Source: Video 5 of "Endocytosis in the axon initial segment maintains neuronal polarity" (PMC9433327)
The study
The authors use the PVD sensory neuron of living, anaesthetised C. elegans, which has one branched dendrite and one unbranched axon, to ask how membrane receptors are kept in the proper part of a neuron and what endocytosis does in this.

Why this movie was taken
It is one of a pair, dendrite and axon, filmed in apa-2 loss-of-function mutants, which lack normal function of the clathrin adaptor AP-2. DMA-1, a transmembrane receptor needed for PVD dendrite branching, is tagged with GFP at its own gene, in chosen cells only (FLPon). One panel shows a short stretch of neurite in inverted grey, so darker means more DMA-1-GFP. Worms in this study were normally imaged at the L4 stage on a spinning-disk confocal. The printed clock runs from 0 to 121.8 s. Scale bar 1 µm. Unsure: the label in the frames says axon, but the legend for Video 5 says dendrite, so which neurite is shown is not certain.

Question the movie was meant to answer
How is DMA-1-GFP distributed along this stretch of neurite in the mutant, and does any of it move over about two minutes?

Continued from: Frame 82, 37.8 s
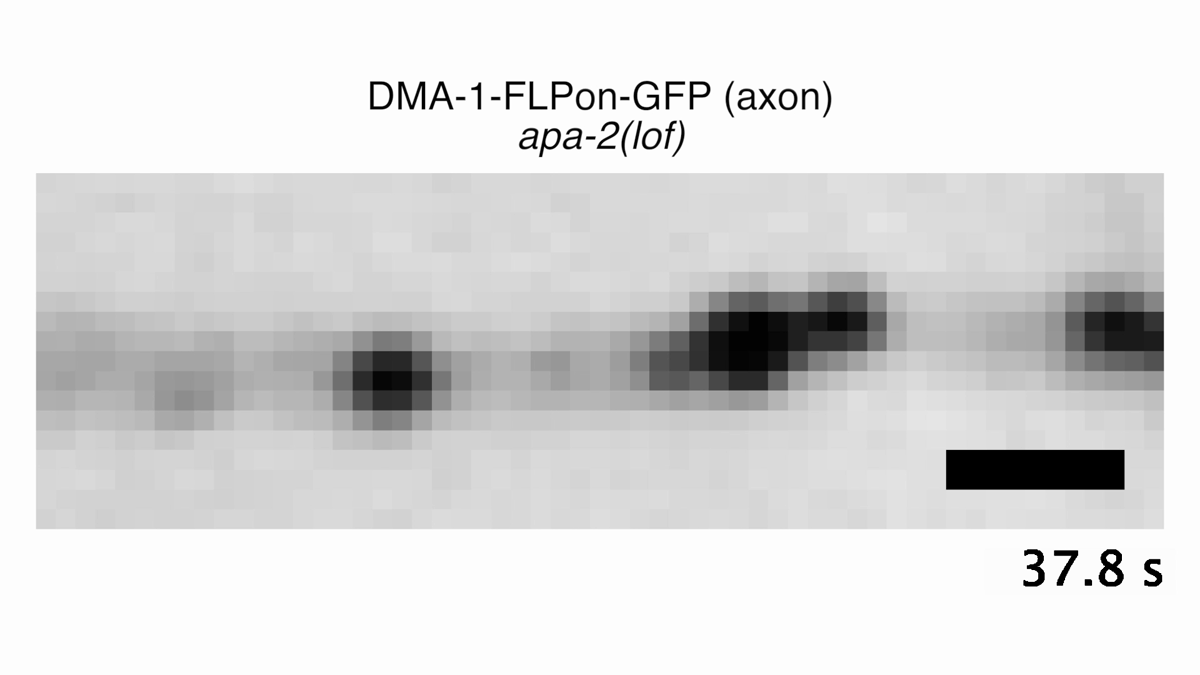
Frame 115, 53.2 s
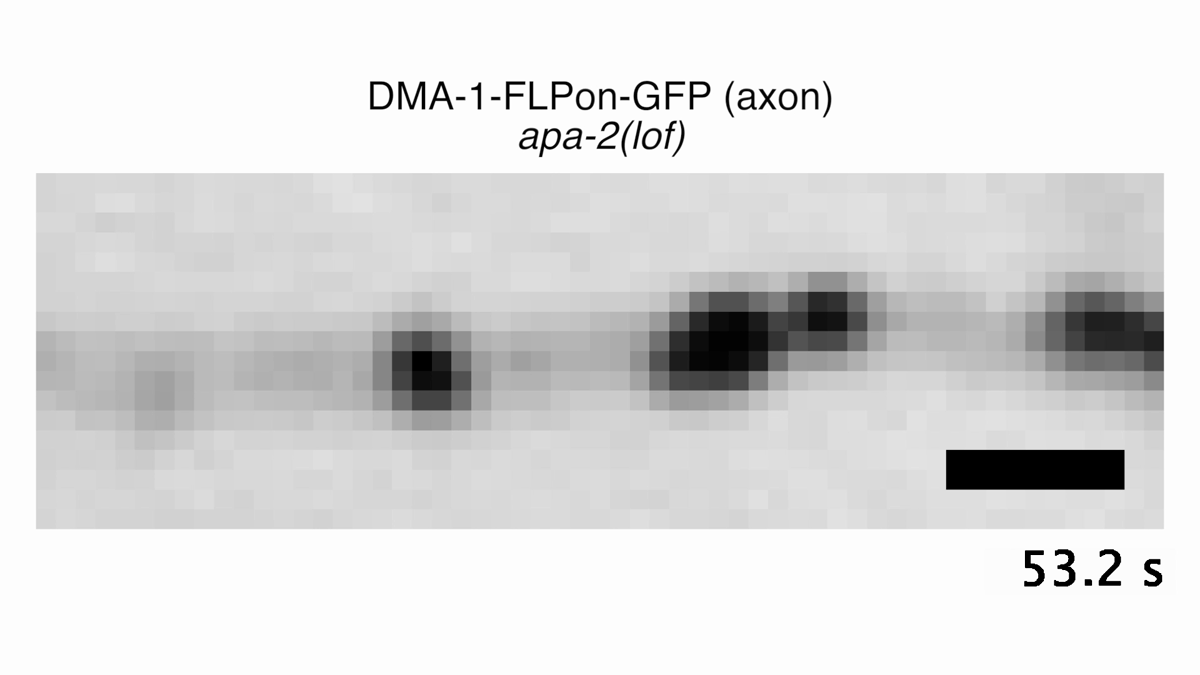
The neurite ends the large carrier's run and leaves it beside the middle punctum, while the rear punctum reverses direction. The large body draws in its trailing tail by 39.2 s, pushes about 0.3 µm onto the middle punctum by 40.6 s, then slides back about 0.4 µm by 53.2 s. A lighter gap separates it from the middle punctum from about 49 s, so some 15 s of contact produced no lasting merger. The middle and last puncta also slip back by about 0.1 µm, so slight drift may explain part of this retreat.

The rear punctum moves about 0.4 µm toward the crowded end by 42.0 s, then turns and covers about 0.6 µm the other way. It does so in two steps, about 0.4 µm between 43.4 and 46.2 s and 0.3 µm between 49.0 and 50.4 s, slipping back nearly 0.2 µm in between. Its neighbours do not match this swing, so drift cannot explain it. Opposing motors taking turns on one carrier are a probable cause, although diffusion on a loose tether could also do this. A faint patch behind it barely moves, and could be a weak vesicle or surface receptor.

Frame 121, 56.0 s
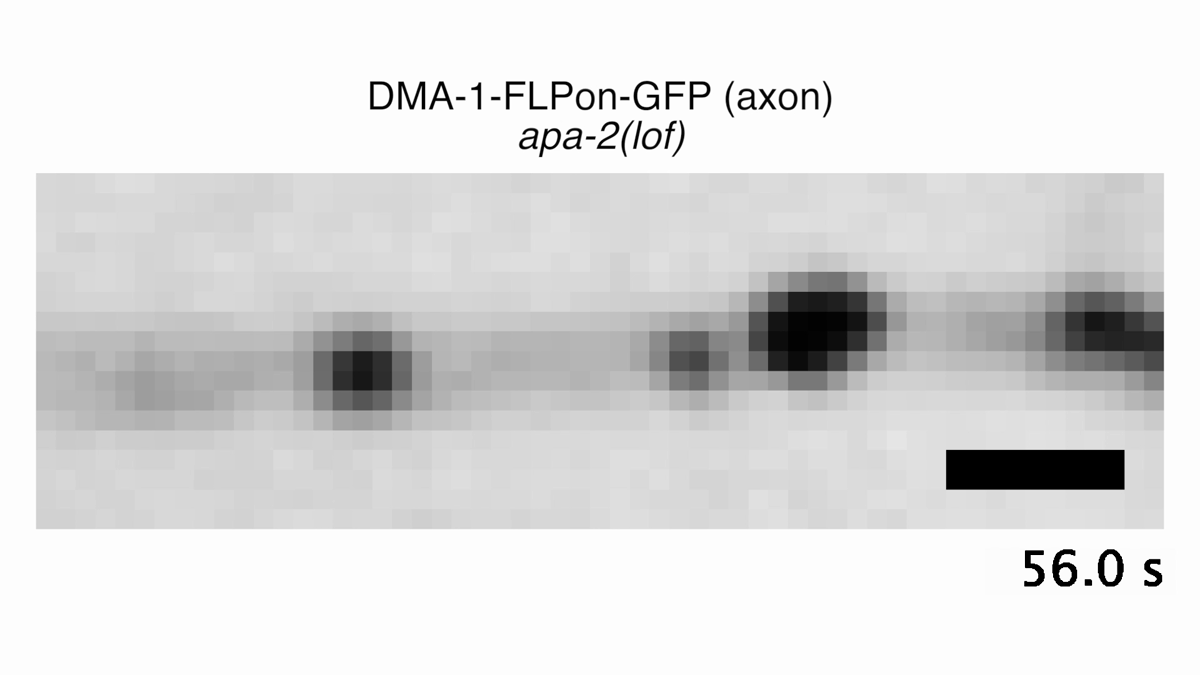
The neurite drives its large DMA-1 carrier onto the middle punctum again, and a smaller DMA-1 structure stays behind. The large body advances about 0.3 µm by 54.6 s, closing the gap, and by 56.0 s the two appear as one compact body centred where the middle punctum had been. The small punctum left about 0.7 µm behind it sits where the large body's trailing part was, and weak signal already marked that spot at 54.6 s. It was therefore probably a separate carrier stacked in the large body, perhaps the tail seen during its earlier run, or a fragment shed by fission. The middle punctum slipping past the other way is less likely but not excluded.

The rear punctum pauses until 54.6 s, then steps nearly 0.4 µm toward the crowded end. This second reversal strengthens the case for motors of opposing polarity, though a loose tether remains possible. The last punctum barely moves, so drift does not explain these opposing steps.

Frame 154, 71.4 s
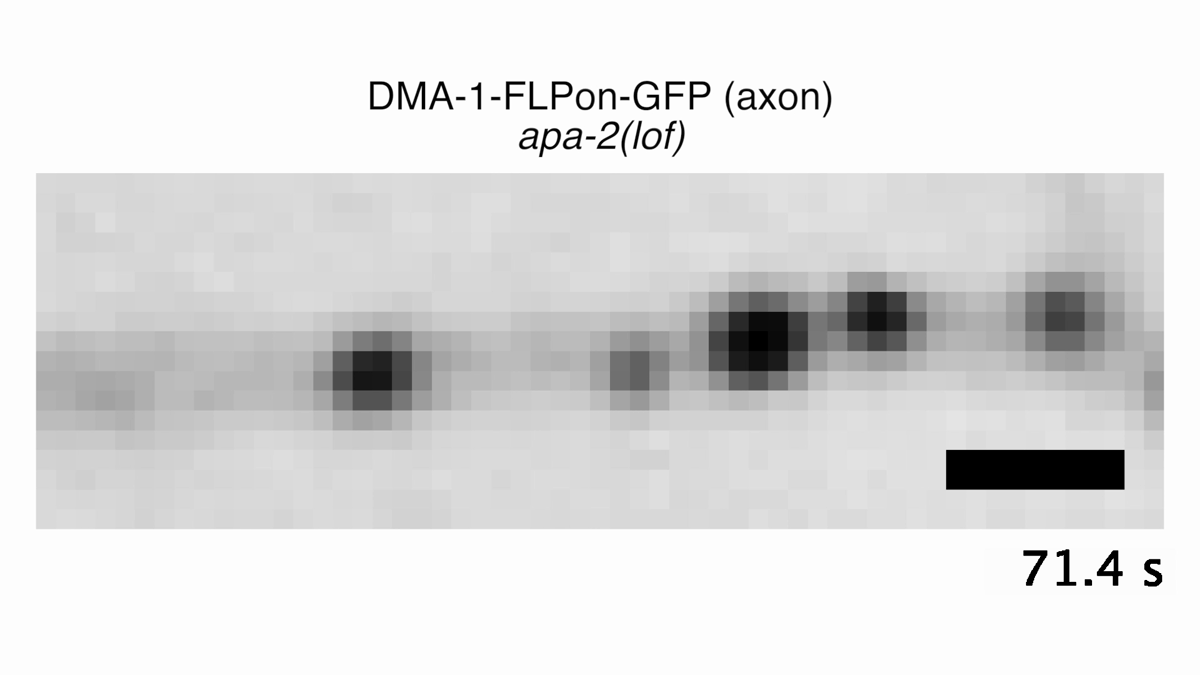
The neurite separates its large DMA-1 carrier from the middle punctum after another temporary meeting. The joined body stretches back over the small punctum at 58.8 s and compacts at 60.2 s. It opens from 65.8 s, leaving a large rear carrier and a smaller front punctum about 0.7 µm apart by 71.4 s. Both are about as distinct as before they met, so close stacking again explains this better than lasting fusion, though fission is not excluded.

The small, large and last puncta, and the faint patch, all retreat 0.2 to 0.3 µm toward the crowded end, so some slow drift is likely. The middle punctum advances against it. The rear punctum also steps about 0.3 µm forward between 60.2 and 63.0 s, a third reversal that favours opposing motors or a loose tether.

Between 68.6 and 71.4 s the stretched signal beside the last punctum clears, leaving a weaker, compact punctum. A carrier probably ran out of view, although a tubule could have retracted or left focus.

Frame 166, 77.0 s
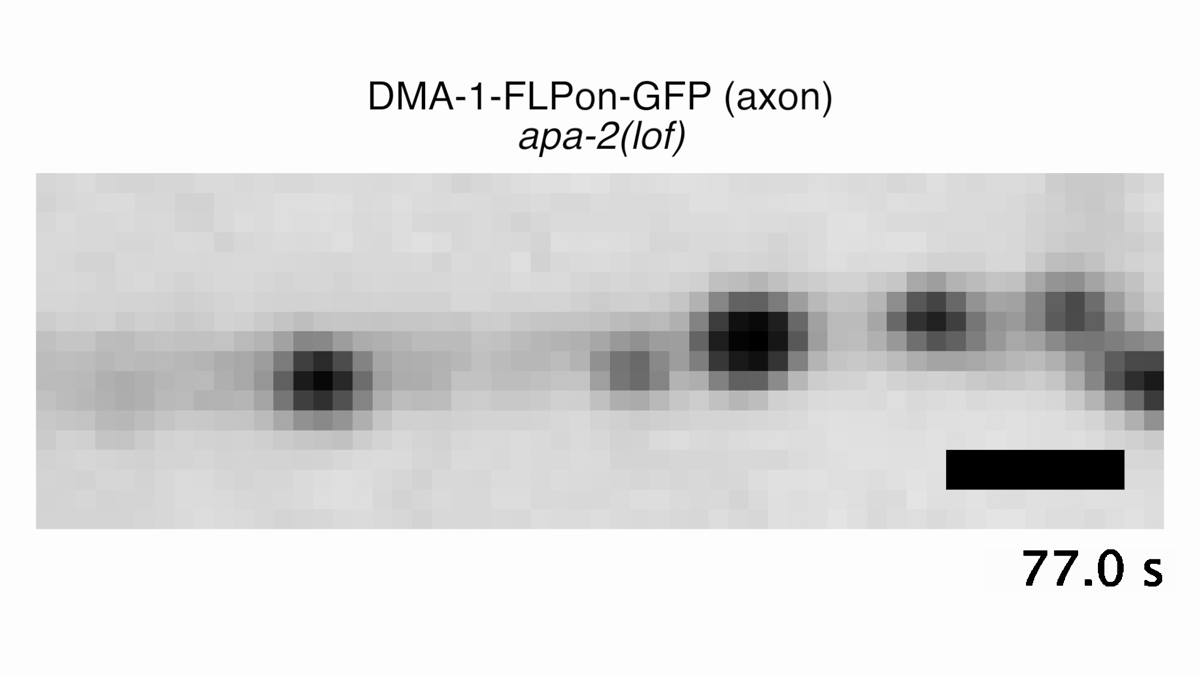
The neurite brings DMA-1-GFP back into view beyond the last punctum while widening the gap between the two carriers that had met. A weak trace at the far edge strengthens by 72.8 s and grows into a strong, partly visible body by 77.0 s. Its inward creep is toward the crowded end, so the carrier that probably left by 71.4 s may be returning, although a different one could be arriving.

The middle punctum stays within about 0.1 µm until 75.6 s, then steps roughly 0.3 µm toward the sparser end in 1.4 s. The large carrier hardly moves and the two now lie about 1 µm apart, further evidence against lasting fusion.

The rear punctum moves back about 0.2 µm by 74.2 s, forward by a similar amount, then back about 0.3 µm. Its steady neighbours exclude drift; alternating opposing motors or motion on a loose tether could explain this.

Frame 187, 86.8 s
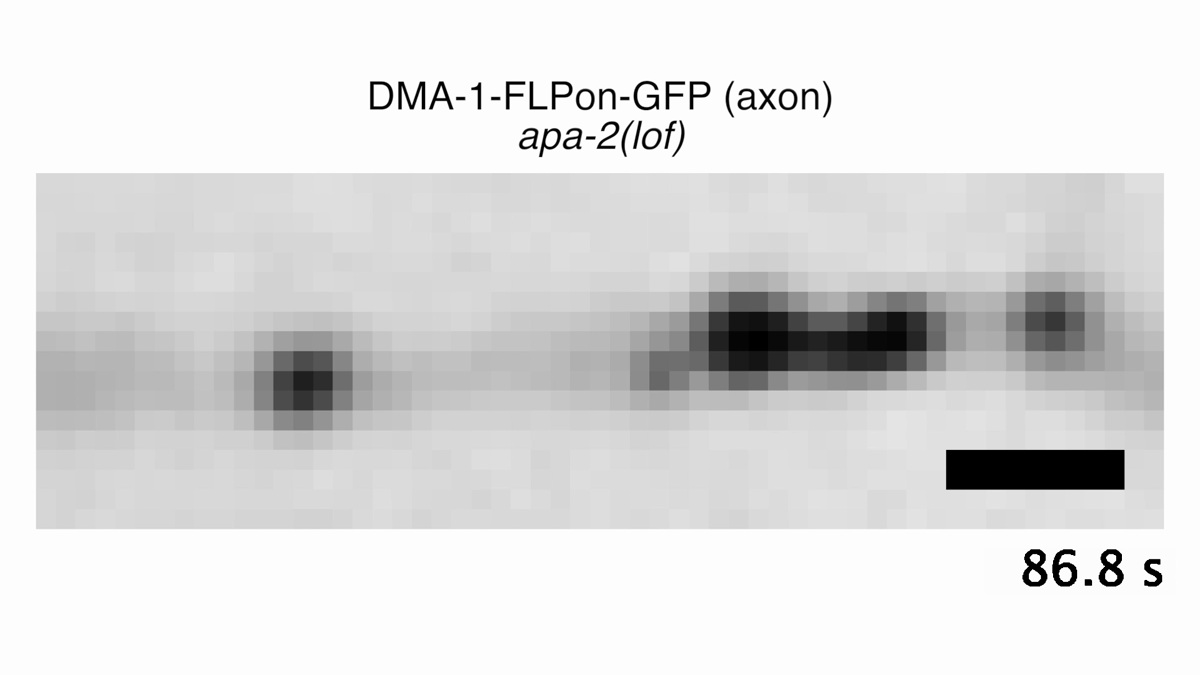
The neurite now carries DMA-1-GFP on a clear run toward the crowded end, firm evidence for the two-way traffic suspected earlier. The carrier that was entering from beyond view reaches the last punctum by 78.4 s, bridges the next gap by 79.8 s and lies against the middle punctum by 81.2 s. It covers roughly 1 µm in 4.2 s, about 0.25 µm/s, which suits motor transport with brief slowing. The last punctum keeps its place and similar strength, so the carrier probably passed it without fusing.

The combined body pauses until 84.0 s. By 86.8 s its rear has drawn in about 0.3 µm and its signal reaches the large carrier. This could be a carrier moving on or a tubule bridging them. Which motor drives which direction cannot be told here: in wild type, microtubules lie mostly minus-end out in the anterior PVD dendrite but plus-end out in the posterior dendrite, as in the axon (PMC4669152), and the side of the cell body is not shown.

The small punctum steps about 0.2 µm against the large carrier by 81.2 s. The rear punctum, after a 0.1 µm slip, pauses, so drift cannot explain the run.

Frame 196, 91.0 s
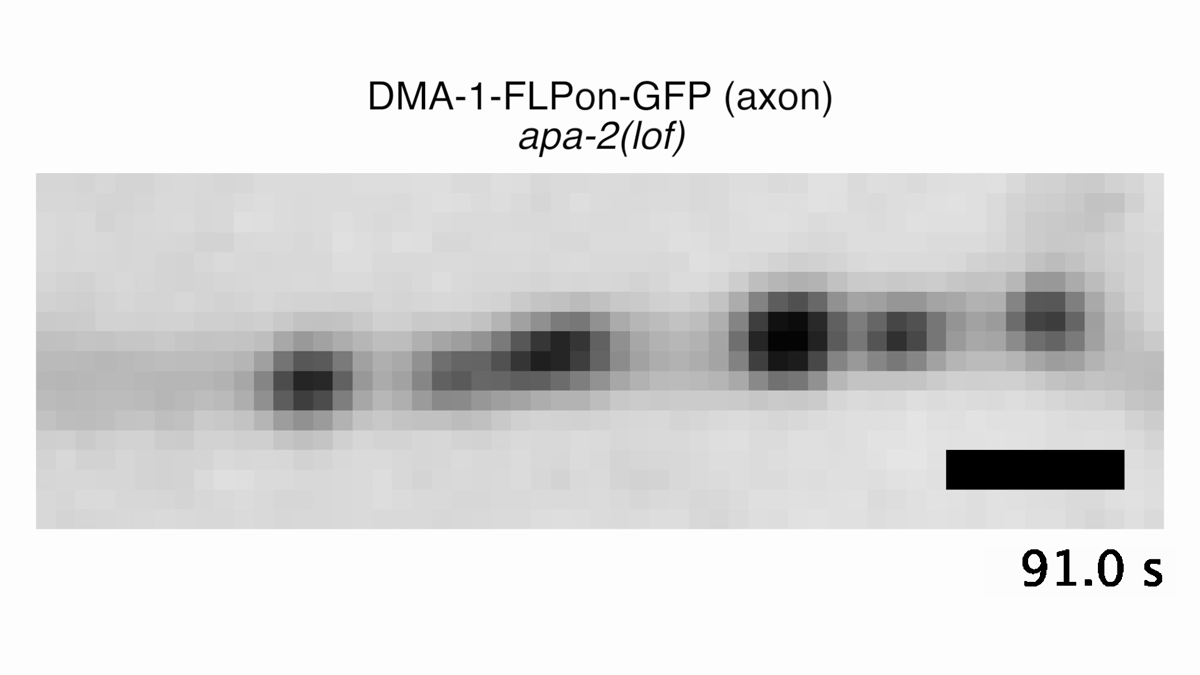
The neurite carries DMA-1-GFP further toward the crowded end, past the large carrier. By 88.2 s the signal at the middle punctum drops to a weaker spot and joins the large body. A stretched carrier leaves the other side by 89.6 s and is clear of it by 91.0 s. If this is one carrier throughout, it covers about 1.9 µm in 4.2 s, roughly 0.45 µm/s, consistent with motor transport. The middle punctum remains behind, favouring a carrier moving on over a static tubule. The large body also stays compact and strong, so passage is likelier than lasting fusion, although the two could have exchanged cargo or swapped identity.

The small punctum runs ahead of it for about 1.1 µm, and the two keep a spacing near 0.6 µm from 89.6 to 91.0 s. They may be linked by membrane or share a track. The rear and last puncta hardly move, excluding drift, while the large body shifts about 0.2 µm the other way.

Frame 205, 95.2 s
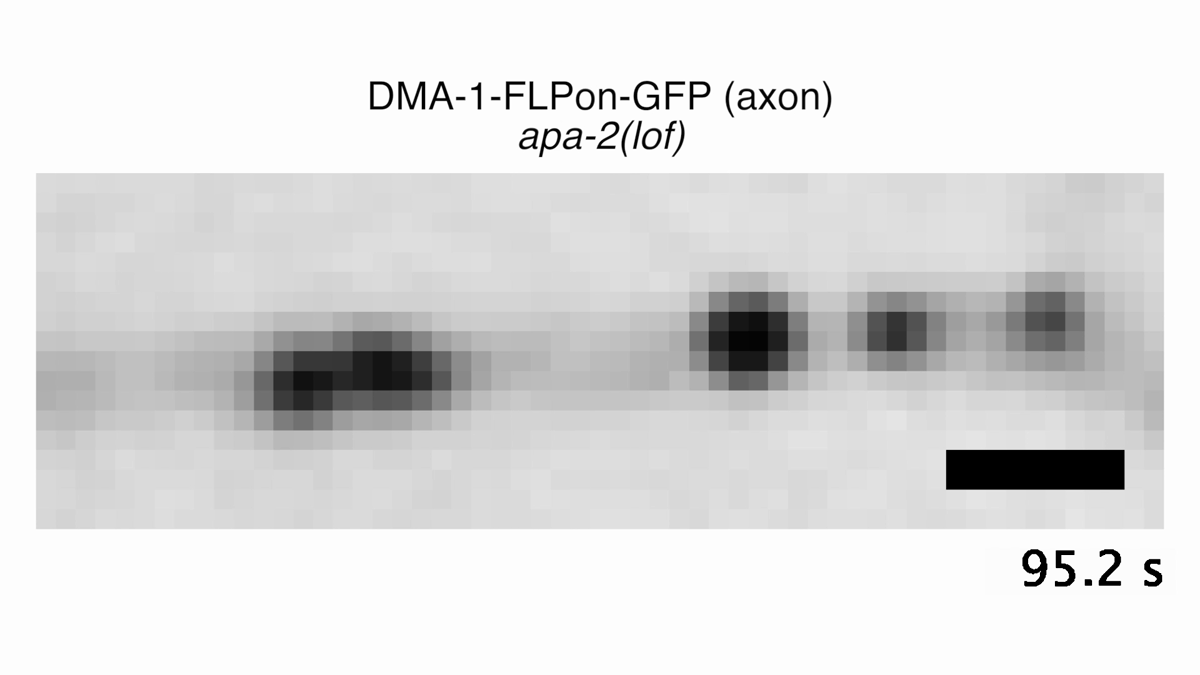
The neurite carries its DMA-1-GFP carrier up to the rear punctum, in a run that starts slowly and then speeds up. The carrier barely advances until 92.4 s, covers about 0.2 µm by 93.8 s and then roughly 0.7 µm by 95.2 s. That last step, near 0.5 µm/s, matches its earlier run and suits a motor resuming after a pause.

The small punctum leads by about 0.6 µm until 93.8 s, which keeps a membrane link or shared track plausible. By 95.2 s it is no longer distinct, and the rear punctum, which stayed in place, looks stronger. The small punctum has probably stacked on the rear punctum or into the narrow space before the carrier. Two peaks remain about 0.4 µm apart, so the carrier and rear punctum have not demonstrably fused.

The large body also steps about 0.2 µm toward the crowded end, mostly in the last 1.4 s. The middle and last puncta hold still, so this is local movement rather than drift. Only weak shaft signal remains behind the carrier.

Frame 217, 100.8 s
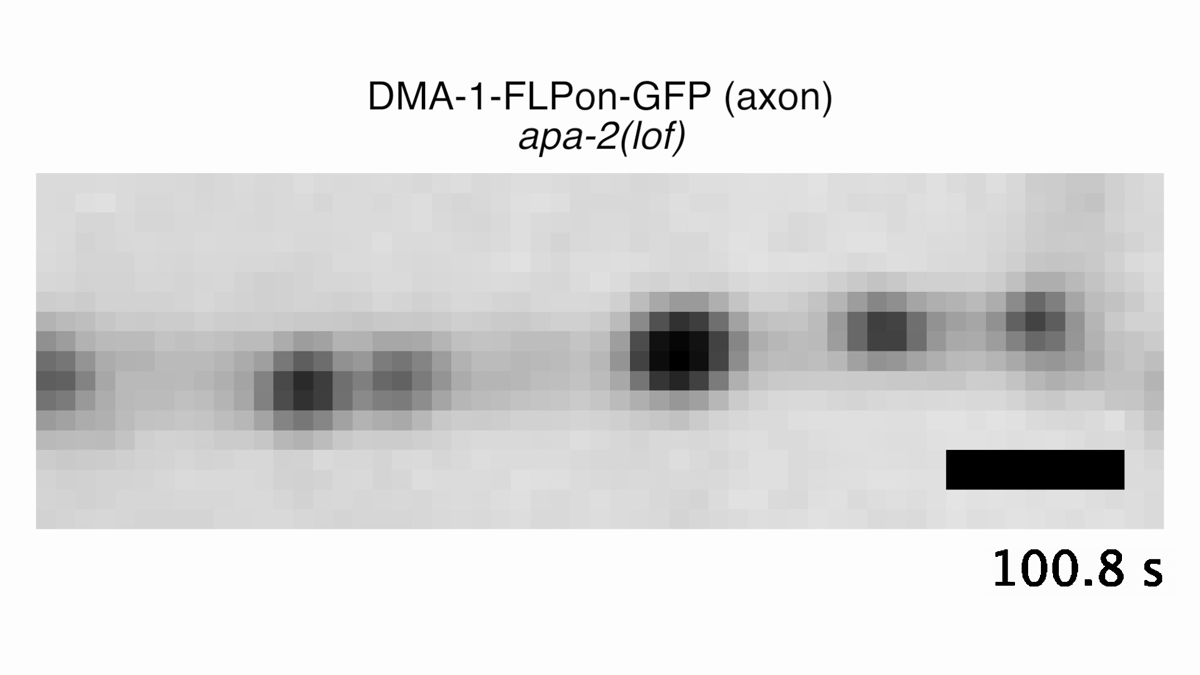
The neurite carries its DMA-1-GFP carrier past the rear punctum and out of view toward the crowded end. The carrier stretches through the rear punctum by 96.6 s and reaches the edge of view by 98.0 s, moving about 0.6 µm/s, a sustained motor-driven pace. The rear punctum keeps its place and remains distinct, so meeting a stationary DMA-1 structure again neither stopped the carrier nor showed lasting fusion.

A weak punctum stays about 0.5 µm behind the rear one. It could be the small punctum, overtaken by the carrier, which would argue against the membrane link I suggested; it could also be material the carrier shed, with the small punctum leaving ahead of it.

Signal is nearly absent at the crowded edge at 99.4 s but strong again by 100.8 s, so this carrier may have reversed or another arrived. The large body meanwhile creeps 0.4 µm toward the crowded end, well beyond its neighbours' shifts of under 0.1 µm, which suits slow or interrupted transport.

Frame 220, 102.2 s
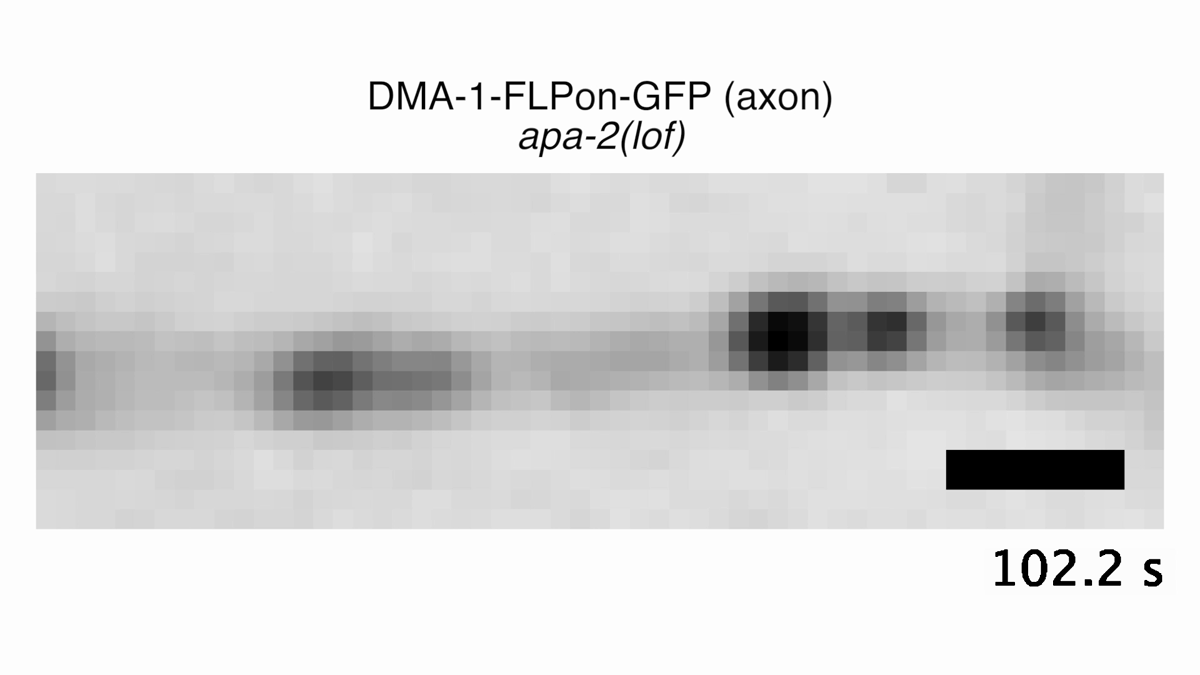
The neurite reverses its large DMA-1 carrier, sending it back toward the sparser end at motor-like speed. After creeping about 0.4 µm toward the crowded end, the body covers roughly 0.55 µm the other way in 1.4 s (about 0.4 µm/s). It now lies about 0.6 µm from the middle punctum, with signal bridging them, while the middle and last puncta hold still, so drift cannot explain the run. This matches its pace on the earlier sustained run, and opposing motors taking over on one carrier are the likeliest cause. Weak, extended signal on the shaft it vacated could be a thin tubule, a small carrier left behind, or surface receptor.

The rear punctum and the weak one beside it shift about 0.1 to 0.2 µm the same way and blend into one stretched body, which may be closer stacking or a membrane link. The signal at the crowded edge instead recedes by a similar amount, so it did not continue inward.

